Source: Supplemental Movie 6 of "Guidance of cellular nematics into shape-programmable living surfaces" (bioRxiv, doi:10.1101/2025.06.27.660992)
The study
The authors culture NIH-3T3 mouse fibroblasts, measure cell orientation and the forces of the cell layer, and ask how orientation relates to tissue mechanics and shape. Places where local orientational order is lost are called topological defects (+1/2 or -1/2).

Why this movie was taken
It is part of the test of the patterning method. Flat substrates carry adhesive fibronectin interrupted by non-adhesive lines about 2 µm thick (cell-repellent PEG coating). Phase contrast, no fluorescent marker; the pattern itself is not shown as an overlay. Three regions are stacked, differing in line design: top, uniform horizontal alignment; middle, a +1/2 defect; bottom, a -1/2 defect. These are the intended designs. No drug treatment is mentioned. The printed clock runs from 0 h to 63 h over 192 frames (about 20 min per frame if evenly spaced). Scale bar 100 µm.

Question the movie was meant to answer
How do cell shape, orientation and coverage change over time on each line design, and does the cell arrangement relate to the design?

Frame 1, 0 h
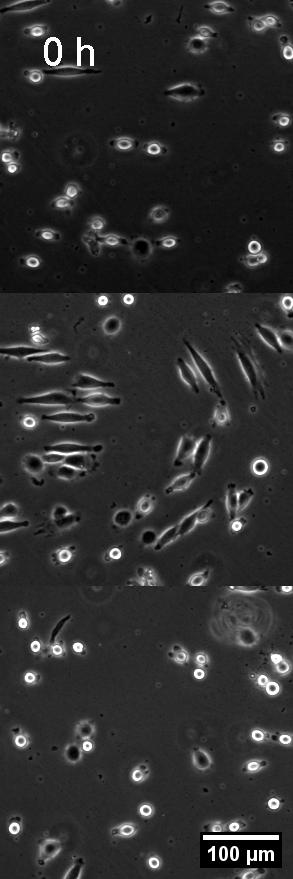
NIH-3T3 fibroblasts settle on fibronectin, bind it through integrins, and spread by actin-driven protrusion while actomyosin contraction pulls the body into a spindle. The roughly 2 µm PEG lines offer no adhesion, so protrusion and focal adhesions should be favoured along the fibronectin between them. This is contact guidance, known from other grooved and striped substrates. As fibroblasts proliferate and crowd, they also align with neighbours, and the experiment asks whether the line design sets the order of the resulting sheet, including its half-integer defects.

At 0 h the cells are sparse and at an early, uneven stage of attachment. In the top and bottom regions most are still rounded and thick, hence their bright phase halos. Several in the top region have small dark protrusions at their left and right ends, and a few are already horizontal spindles. The bottom cells show little collective orientation yet.

The middle cells are further along, perhaps because they had longer to spread before recording. Spindles lie horizontally on the left and follow a curved arc on the right, as expected around a +1/2 defect. Many of these cells have few or no touching neighbours, so the substrate, rather than crowding, probably orients them. Their dark, blunt tips are probably adhesive protrusions.

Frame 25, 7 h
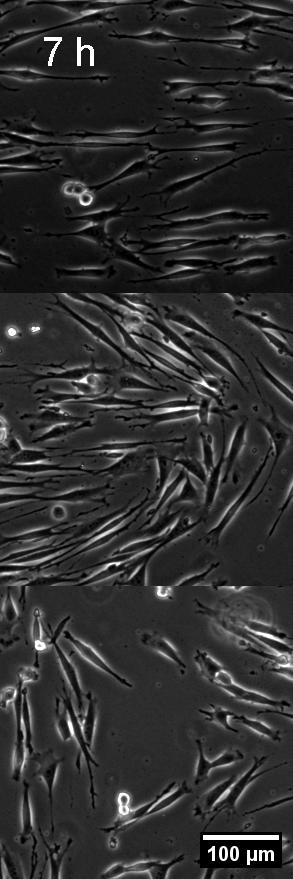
The fibroblasts have gone from attaching to fully polarised, and all three regions now show the order expected from their line designs. Most rounded cells flattened within about 2 to 5 h, last in the bottom region, then drew out into long spindles with thin processes. Adhesion probably stabilises protrusions along the fibronectin tracks, with actomyosin tension and microtubules maintaining the long axis.

Bottom cells stand near vertical on the left and slant in opposite directions at upper and lower right, around a nearly empty centre. This fits a -1/2 defect, and because many are still separated, it strengthens the case for substrate guidance over crowding. Middle cells now bend around the +1/2 core, where horizontal spindles meet the transverse arc; neighbour contact may reinforce alignment there. A few oblique, branched top cells suggest the thin lines bias cells without confining them.

Bright rounded doublets, such as the one at 7 h in the bottom region, are probably dividing cells. Division, spreading and migration into view could all raise coverage.

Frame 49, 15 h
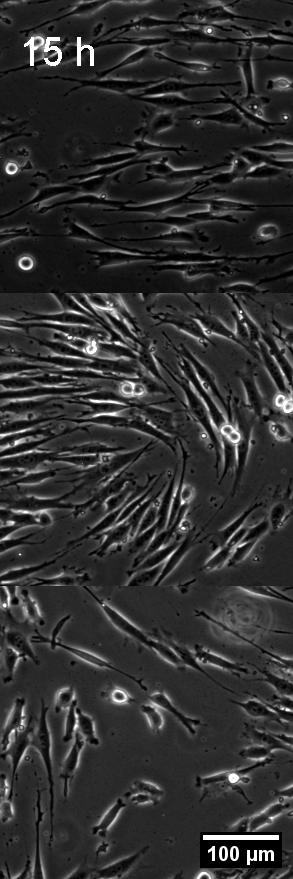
The fibroblasts keep migrating and dividing, yet each region holds its order. Individual cells change position within hours while the local axis stays, so the orientation probably resides in the substrate and is passed to whichever cell occupies it.

In the middle region, cells along the upper flank join into a continuous bend around the +1/2 core by about 13 h, then separate again by 15 h, so the sheet is not yet cohesive. Short, multi-branched cells appear at the core around 9 to 11 h, probably because tracks and neighbours there give conflicting cues.

Misaligned cells in the top region can turn without rounding up. Two short cells standing upright side by side at 10 h, possibly new daughters, send out lateral processes and look star-shaped at 11 h; by about 12 h both are horizontal. Protrusions along the lines probably win over those across them. Another crosswise cell is present at 15 h, when several rounded doublets are probably late mitoses.

In the bottom region, short cells, some paired, enter the still-sparse centre and long spindles extend along its upper side. Coverage there stays near half of the field, so crowding still cannot explain its order.

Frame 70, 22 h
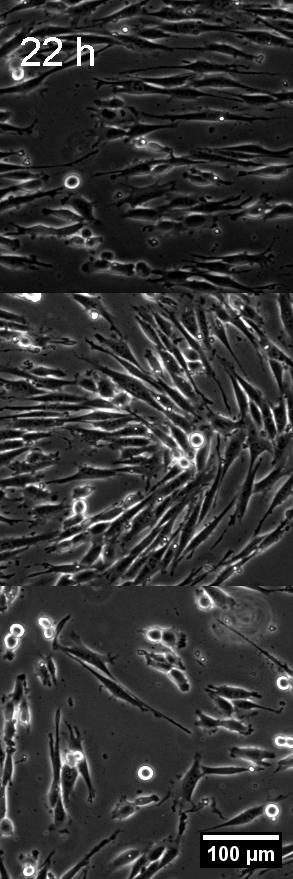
The fibroblasts are now adding cells mainly by division, with bright rounded cells and touching doublets recurring in all three regions from about 17 h. Daughters respread rather than stay clustered: the doublet on the arc ahead of the +1/2 core at 15 h flattens into two elongated cells within about 20 min. A neighbour farther along the arc then stays rounded for about an hour, divides near 17 h, and its daughters are spindles by about 18.5 h.

In the middle region, new and migrating cells pack both flanks, and their smooth bend around the core sharpens into a V by 21 h. Neighbour alignment probably now reinforces the substrate there. The core stays within roughly a cell length. In unpatterned myoblast sheets most +1/2 defects move, but some stay put [PMC10019763], so the lines may pin it, although a slow fibroblast sheet could look the same.

The top region loses its upright cell by about 17 h. Its order then dips: a rounded cell splits crosswise near 20 h, and its short daughters lie across the axis until nearly 22 h, when the region is mostly horizontal again.

The bottom remains sparse. A long oblique spindle extends along the upper left of the -1/2 centre, while a branched cell at its lower right probably receives conflicting cues. Divisions there leave short, poorly aligned cells, so coverage gains little.

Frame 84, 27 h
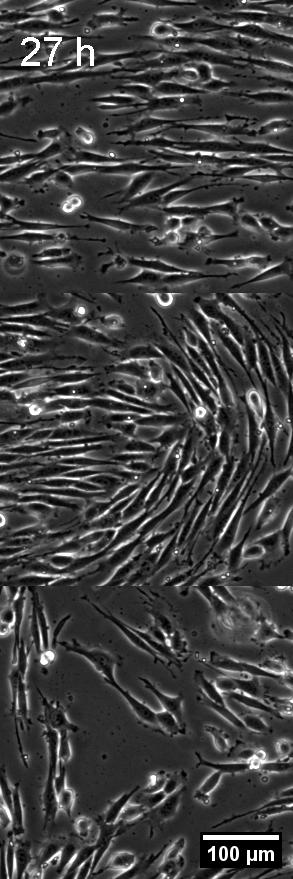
The fibroblasts keep multiplying, and the sheet densifies without losing its imposed pattern. Ahead of the +1/2 core, two single rounded cells at 25 h each become a doublet within about 40 min, the clearest evidence so far that such doublets are divisions. One partner of the outer pair stays compact and bright and comes to lie beside the core by 27 h, so not every daughter respreads promptly.

In the middle region, spindles close most of the gap behind the core by about 25 h. Short, broad cells occupy the core through about 26 h, some probably new daughters, while the surrounding cells form a rounder arc. By 27 h slender horizontal spindles converge on the core again, so the V noted earlier was one of several passing local arrangements. The core itself wanders by some 30 to 40 µm, less than the length of an extended spindle.

In the bottom region, the branched cell is gone by about 25 h. Bundles of near-parallel spindles now border an empty triangular centre on three sides, a clearer -1/2 pattern. Neighbour alignment probably contributes within these bundles, but cells across the gap do not touch, so the lines most likely set their relative angles.

The top region fills unevenly and stays mostly horizontal.

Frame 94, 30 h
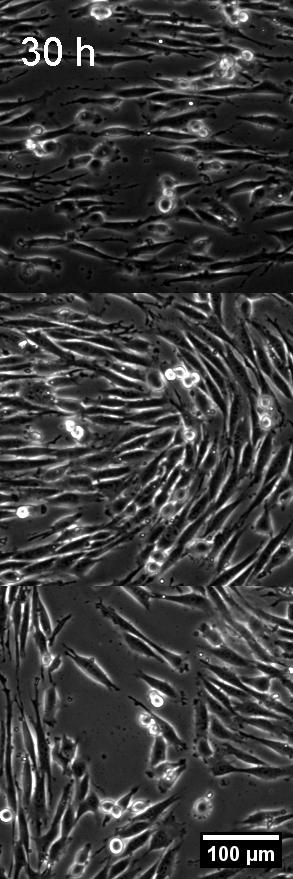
The fibroblasts enter a wave of division, with more bright rounded cells and doublets in all three regions by 29 to 30 h. One cell behind the +1/2 core and one in the top region go from single to paired within about an hour, and a cluster beside the core is probably two newly divided pairs. Shared seeding history may partly synchronise their cycles.

The top region also loses cover abruptly. Near 29 h several spindles withdraw within about 20 min and leave a straight-edged gap, tripling the bare area in that patch from about 16% to 49%. The rounded cells along its edge appear later, so mitotic rounding alone does not explain it; a sudden loss of adhesion or recoil under tension is possible. Rounding probably enlarges this gap and those behind the core. Neighbouring cells keep their axes across them, and the core stays put, with short, crowded cells on its lower flank.

The bright round cell at the core, apparently the unspread daughter from the 25 h division, has stayed compact for about 5 h. That is too long for a normal mitosis, so it may be arrested, dying or loosely attached.

In the bottom region, cells pack the left and right bundles while the upper diagonal chain breaks into separate spindles. The -1/2 centre remains open.

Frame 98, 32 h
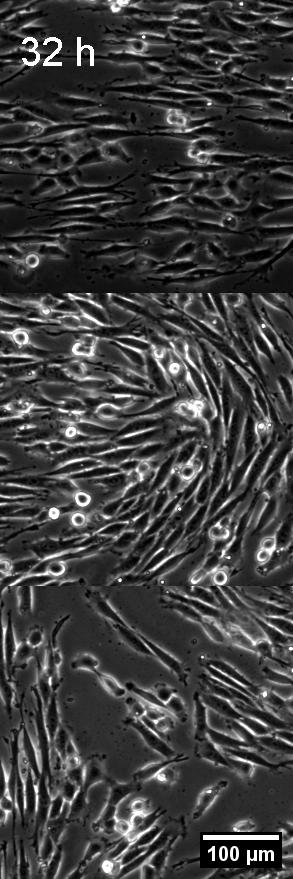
The division wave continues, and one isolated cell shows how orientation can survive it. An oblique spindle at the upper left of the -1/2 centre rounds up within about 20 min, becomes a doublet in the next 20 min, and by 32 h its daughters are short spindles in line along roughly the mother's axis. With almost no neighbours to copy, they probably follow adhesive cues. In other adherent cells, retraction fibres left on the adhesive substrate orient the mitotic spindle, which could act here too.

At the +1/2 core, a cell rounds and gives way to a bright cluster, probably new daughters, yet the surrounding bend holds. New rounded cells and doublets also appear in the top region, which stays horizontal.

The pair behind the core, which I took for an ordinary division, becomes one compact bright body that stays unspread, so failed cytokinesis, death or departure of one daughter is possible.

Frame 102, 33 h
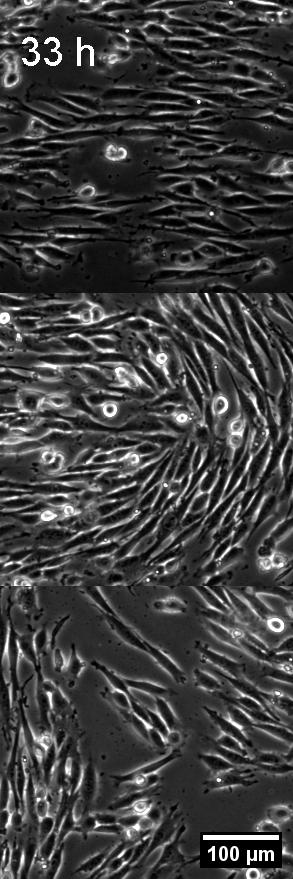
The division wave turns over quickly, and most daughters re-elongate along the local axis within about an hour. Behind the +1/2 core, one rounded cell divides along the horizontal and its daughters flatten in line within roughly 40 min. A top-region cell goes from flattened to rounded to a horizontal doublet in about 40 min. Aligned neighbours, substrate cues, or both could set these division axes.

A broad cell just behind the core rounds up and stays bright for at least 20 min, probably entering mitosis. Its neighbours still curve around the lens-shaped space it leaves, and the bend holds.

The bright cluster at the core, which I called probable daughters, shrinks to a compact body with small fragments, so at least part of it is more likely dying.

Around the -1/2 centre, short clustered cells draw out into parallel oblique spindles. The daughters noted at 32 h diverge, however: one joins that group, while the other becomes short and branched beside the left bundle, so inheritance of the mother's axis is unreliable.

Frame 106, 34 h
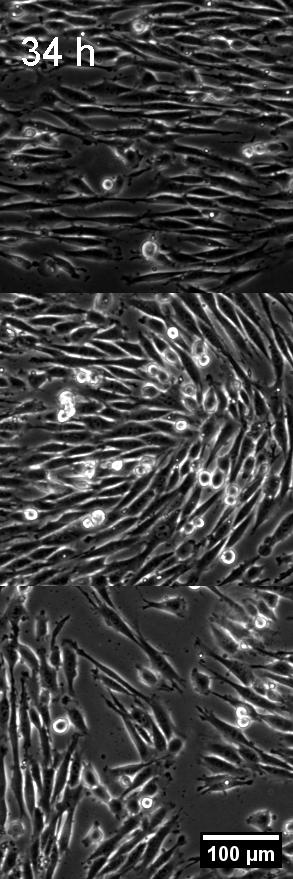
The division wave intensifies around the +1/2 core, where many more cells are rounded at once, yet the bend persists. The broad cell I expected to enter mitosis does divide: it pairs along the horizontal within about 20 min, and its daughters flatten over the next 40 min, refilling most of the space it left. A rounded cell on the upper flank splits obliquely, roughly along the local arc.

Other divisions do not follow the axis. One rounded cell behind the core forms a crosswise doublet, and a large one nearby stays single for about 40 min, then lies in a crosswise bright cluster at 34 h. Substrate and neighbours therefore bias division without fixing it; post-mitotic spreading probably restores alignment.

Bright compact bodies at and behind the core persist without dividing, more consistent with death or poor attachment. In the top region, one cell divides horizontally, but the earlier pair's daughters remain small and irregular. New rounding and division barely change coverage around the -1/2 centre, which stays open.

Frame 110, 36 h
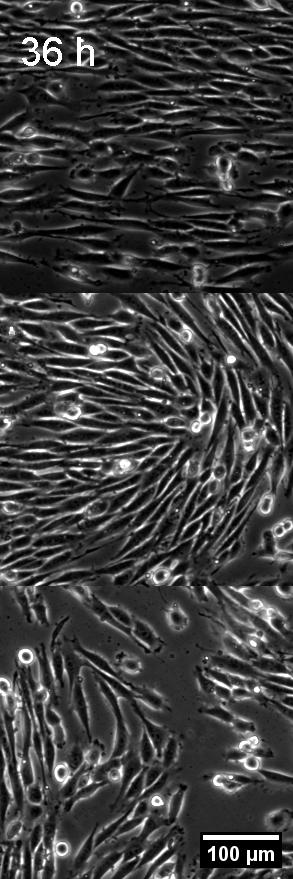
The division wave recedes around the +1/2 core as most rounded cells respread into smooth converging and bending rows, making the defect clearer. At the core itself, a flattened cell rounds within about 20 min and is an oblique doublet 20 min later, without displacing the surrounding arc. The bright body just behind the core flattens into a horizontal spindle, so that cell was viable, contrary to my suggestion of death or poor attachment; another compact body farther back remains bright and unspread.

Division axes remain variable. Beside the left bundle of the -1/2 region, a cell divides along the bundle and its daughters begin flattening in line. In the top region, however, two rounded cells become crosswise doublets and a short oblique cell persists, so post-mitotic spreading probably matters more for alignment than the division axis.

Several right-hand cells around the -1/2 centre shorten or round, widening the gaps. Mitotic retraction and migration probably explain this temporary loss of coverage.

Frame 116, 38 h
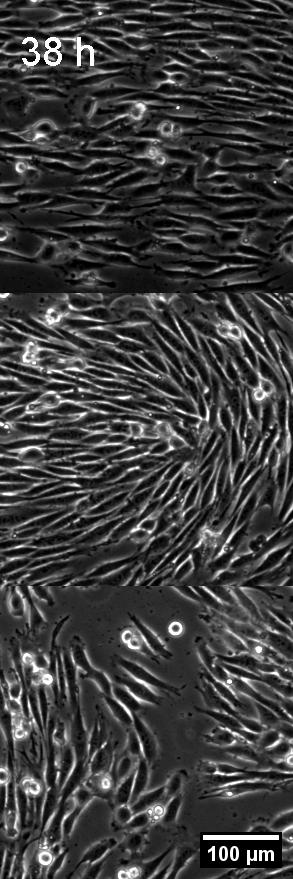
The fibroblasts restore order as they leave mitosis. In the top region, one crosswise doublet flattens by about 36.5 h; in the other, the bright cells come to lie horizontally before they flatten, at about 37.5 h. The sheet stays mostly horizontal, supporting the view that post-mitotic repositioning and spreading matter more than the division axis. New doublets, short oblique cells and a few crosswise ones at 38 h show that the correction is continuous and incomplete.

Just behind the +1/2 core, a cell rounds, forms an oblique doublet within about 20 min, and its daughters flatten over the next 20 to 40 min, still short at 38 h. Ahead of the core, the earlier doublet merges into the arc while another cell divides. Dense spindles again converge in a V around a nearly stationary core. In the doublet at the core itself, one partner flattens quickly; the other stays compact for over an hour before fading, through either late spreading or degeneration.

Right of the -1/2 centre, shortened and paired cells become near-parallel spindles, supporting my suggestion that their retraction was temporary. The centre stays open; one isolated cell there never elongates and is tightly rounded by 38 h, either entering mitosis or poorly attached.

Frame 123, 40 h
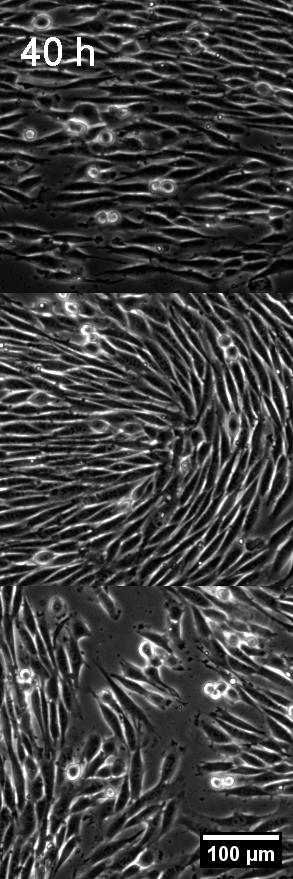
The fibroblasts around the -1/2 centre go through a compact burst of division. Beside the left bundle, several short neighbours round up by about 38.5 h, one still trailing a tapered process. They become clustered daughters by late 39 h and are flattening into short, fanned cells by 40 h. Related lineage or shared seeding history could explain this timing. Their mixed axes suggest that sibling crowding, and possibly conflicting cues near the defect, delay realignment.

A nearby spindle behaves differently: it rounds, divides obliquely along its bundle, and its daughters flatten in line within about an hour. The tightly rounded isolated cell also becomes a doublet and spreads, so it was mitotic, not poorly attached. New doublets appear in the right bundle, and the centre remains open.

Around the +1/2 core, slender spindles form more continuous converging rows and a fuller arc, while short cells persist at the core. Where the compact partner faded, a round cell brightens again near 38.5 h and fades by about 39.5 h; if it is the same cell, it was slow to spread rather than lost. The top region stays horizontal despite repeated rounding; two doublets at 40 h lie along its axis.

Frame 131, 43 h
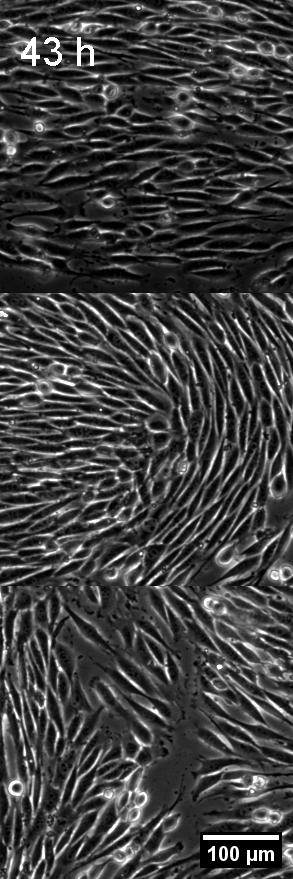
Beside the left bundle of the -1/2 region, the fibroblasts from the division burst regain order as a group. Another neighbour divides obliquely shortly after 40 h, and the short daughters stay crowded through 41 h, then draw out into a fan of oblique spindles by about 42 h. This takes longer than the hour or so an isolated pair needs, supporting the idea that sibling crowding delays realignment. The fan now nearly meets the upper group, where a short cell in the gap has elongated obliquely. The open space narrows there but persists to the right, and cells rounding along its lower edge become a new cluster.

At the left edge, a rounded cell stays single into 43 h below a long empty strip parallel to the bundle, probably its retracted footprint.

Around the +1/2 core, the V relaxes again into a rounder arc, and the core slips back by about 30 µm toward the converging rows. A defect held by the lines can therefore still shift by a fraction of a cell length as its cells rearrange. Clustered divisions on the lower flank at 42 h mostly respread within the hour, leaving short cells behind the core. The top region keeps dividing but stays horizontal.

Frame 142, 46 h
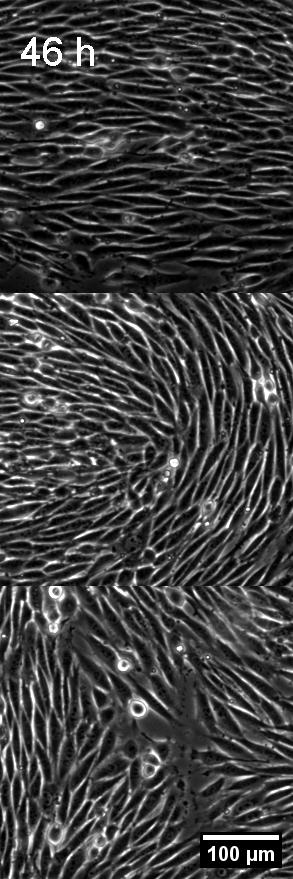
The fibroblasts are now packing toward confluence, and the three line designs read most clearly as continuous cell rows. In the top region, spaces between the horizontal spindles largely close and its alignment is the strongest so far, so neighbour contact probably now reinforces the substrate cue that came first.

Around the +1/2 core, the short, broad cells of 43 h give way to slender converging spindles. An upper-flank cell rounds, divides obliquely along the local arc and flattens within about an hour. Below the core, a granular cell condenses into a small bright body that persists for about three hours, more consistent with death than mitosis. In epithelia, extrusion correlates with the position of a subset of +1/2 defects, where local compression is thought to contribute [PMC10112887], but one event cannot establish that here.

Around the -1/2 centre, the fan and upper oblique group meet, and the right bundle advances, shrinking the gap to a narrow strip. Several cells round up near it by 46 h, probably entering mitosis, so crowding has not yet visibly stopped proliferation.

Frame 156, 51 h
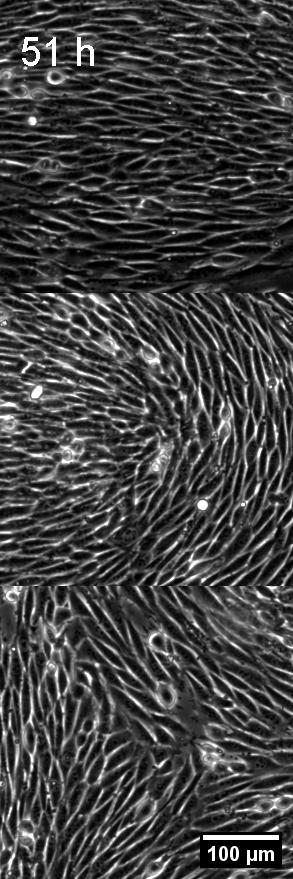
The fibroblasts have almost completed a confluent monolayer while continuing to divide, so contact inhibition, for which NIH-3T3 cells are known, has not yet stopped the cycle.

The three bundles around the -1/2 centre now nearly meet, with only small spaces between them. A rounded cell beside the centre becomes an oblique doublet by 47 h and flattens by about 48 h, confirming mitosis. Doublets appear at its right side around 50 h, and two large rounded cells at 51 h are probably entering mitosis. Between the left and upper bundles a gap opens around 48 h, then refills with short, variably oriented cells, probably including new daughters, so order there lags behind coverage.

The +1/2 core shifts about 25 µm toward the upper flank as its V softens into a rounder arc with short cells. The compact body below it has stayed bright for about seven hours before losing itself in a granular cluster. Similar bodies persist far behind and ahead of the core, and another has lasted about ten hours in the defect-free top region. That weakens any specific link between the defect and probable cell death. The top region packs into narrower horizontal spindles despite repeated rounding.

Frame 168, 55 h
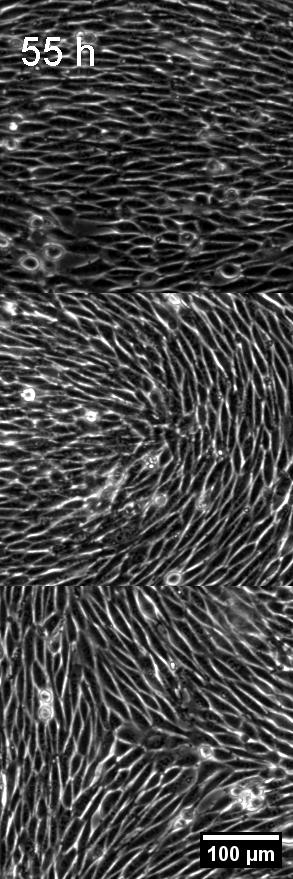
The fibroblasts now form an essentially confluent sheet that still divides, so contact inhibition remains incomplete. Above the -1/2 centre, the two large rounded cells at 51 h were mitotic: both form doublets by about 52 h, roughly along their bundle, and flatten within the next hour or so. Daughters rejoin existing rows, with a new doublet along the left bundle and a bright cluster, probably several dividing cells, in the right bundle at 55 h.

The three bundles close around the -1/2 centre, but broad, flat, irregular cells cover the junction itself, so coverage is restored where no single axis is available. A small round cell beside it persists for over three hours without dividing, perhaps a daughter that cannot spread.

The +1/2 core stays put as rows converge behind it. The granular body on its lower side condenses again near 53 h and breaks up into granules by 55 h, consistent with death, whereas the body ahead of the core, compact for about four hours, dims by about 52 h, through respreading or detachment. The top region stays horizontal and tightly packed.

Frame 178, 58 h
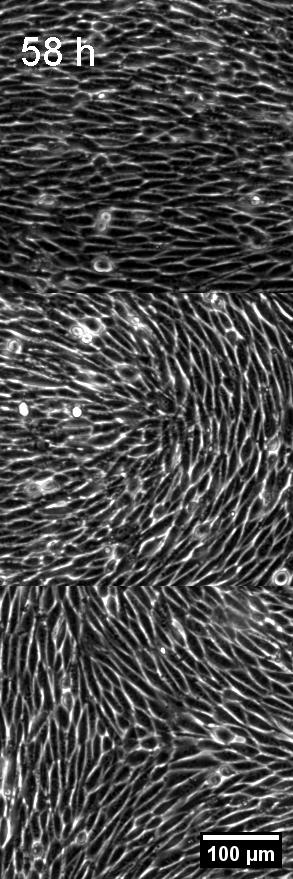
The fibroblasts keep cycling in an essentially confluent sheet, and each local axis survives another round of division. Just behind the +1/2 core, several cells round into a bright cluster by about 57 h, appear as oblique doublets soon after, and have mostly flattened into the converging rows by 58 h. The arc ahead of the core does not shift, so neighbours probably hold the pattern while mitotic cells briefly lose their shape. On the upper flank, a rounded cell becomes an oblique doublet and is still bright an hour later, so respreading varies.

The two compact bodies farther back neither divide nor flatten, and one changes position within about an hour, suggesting loose attachment or death.

At the -1/2 junction, the broad, flat cells give way to short polygonal ones as spindles press in from the sides, so packing still increases where no axis is favoured. In the top region, a rounded cell becomes a crosswise doublet while its neighbours remain horizontal.

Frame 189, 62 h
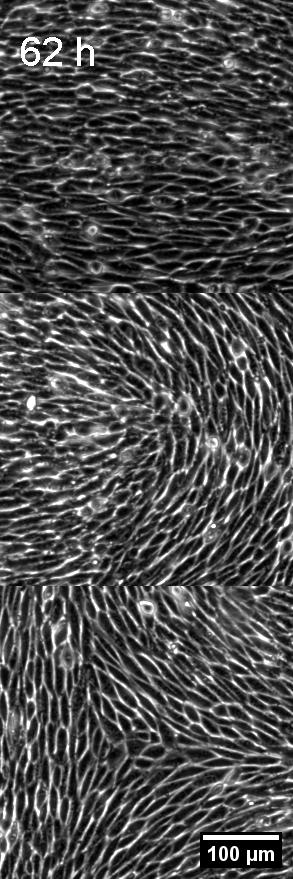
The fibroblasts still divide in the closed sheet, and new daughters are absorbed into the existing order. Above the -1/2 centre, a cell rounds at about 60 h, forms a doublet within some 20 min, and its daughters flatten by about 61 h. They end as short cells beside the junction, probably because dense neighbours leave little room to elongate. The three bundles now meet sharply around a few small polygonal cells, so the defect persists as a junction rather than a gap.

Around the +1/2 core, the slow upper-flank doublet flattens by 60 h. New rounded cells appear at the core and just ahead of it, yet the bend holds. The compact body nearer the core vanishes around 61 h, by late spreading or detachment; the farther one remains bright.

In the top region, the crosswise pair lies roughly horizontally by 60 h, suggesting that daughters can reposition before spreading. Two small rounded cells remain in that region at 62 h; one lies where the pair was and is probably a daughter slow to spread.

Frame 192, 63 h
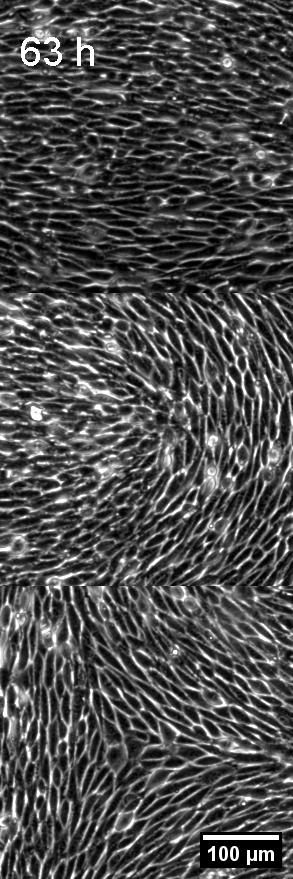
The fibroblasts end the recording as a closed sheet that is still cycling, with each region's order intact. In the left bundle of the -1/2 region, a rounded cell divides along the bundle within about 20 min, and its daughters flatten in line over the next 20 to 40 min. Above the junction, another rounded cell pairs and flattens equally fast, so even dense packing does not prevent respreading. The bundles still meet around a few broad, polygonal cells, and a cell just below them rounds up, probably for mitosis.

The +1/2 bend holds while rounded cells at the core flatten and others appear ahead of it. The bright body far behind becomes lobed without spreading, consistent with death.

In the top region, one of the two small round cells flattens or detaches by 63 h and the other persists.

Order that preceded confluence and outlasted repeated divisions supports line guidance, later reinforced by neighbours, although this movie has no unpatterned control.

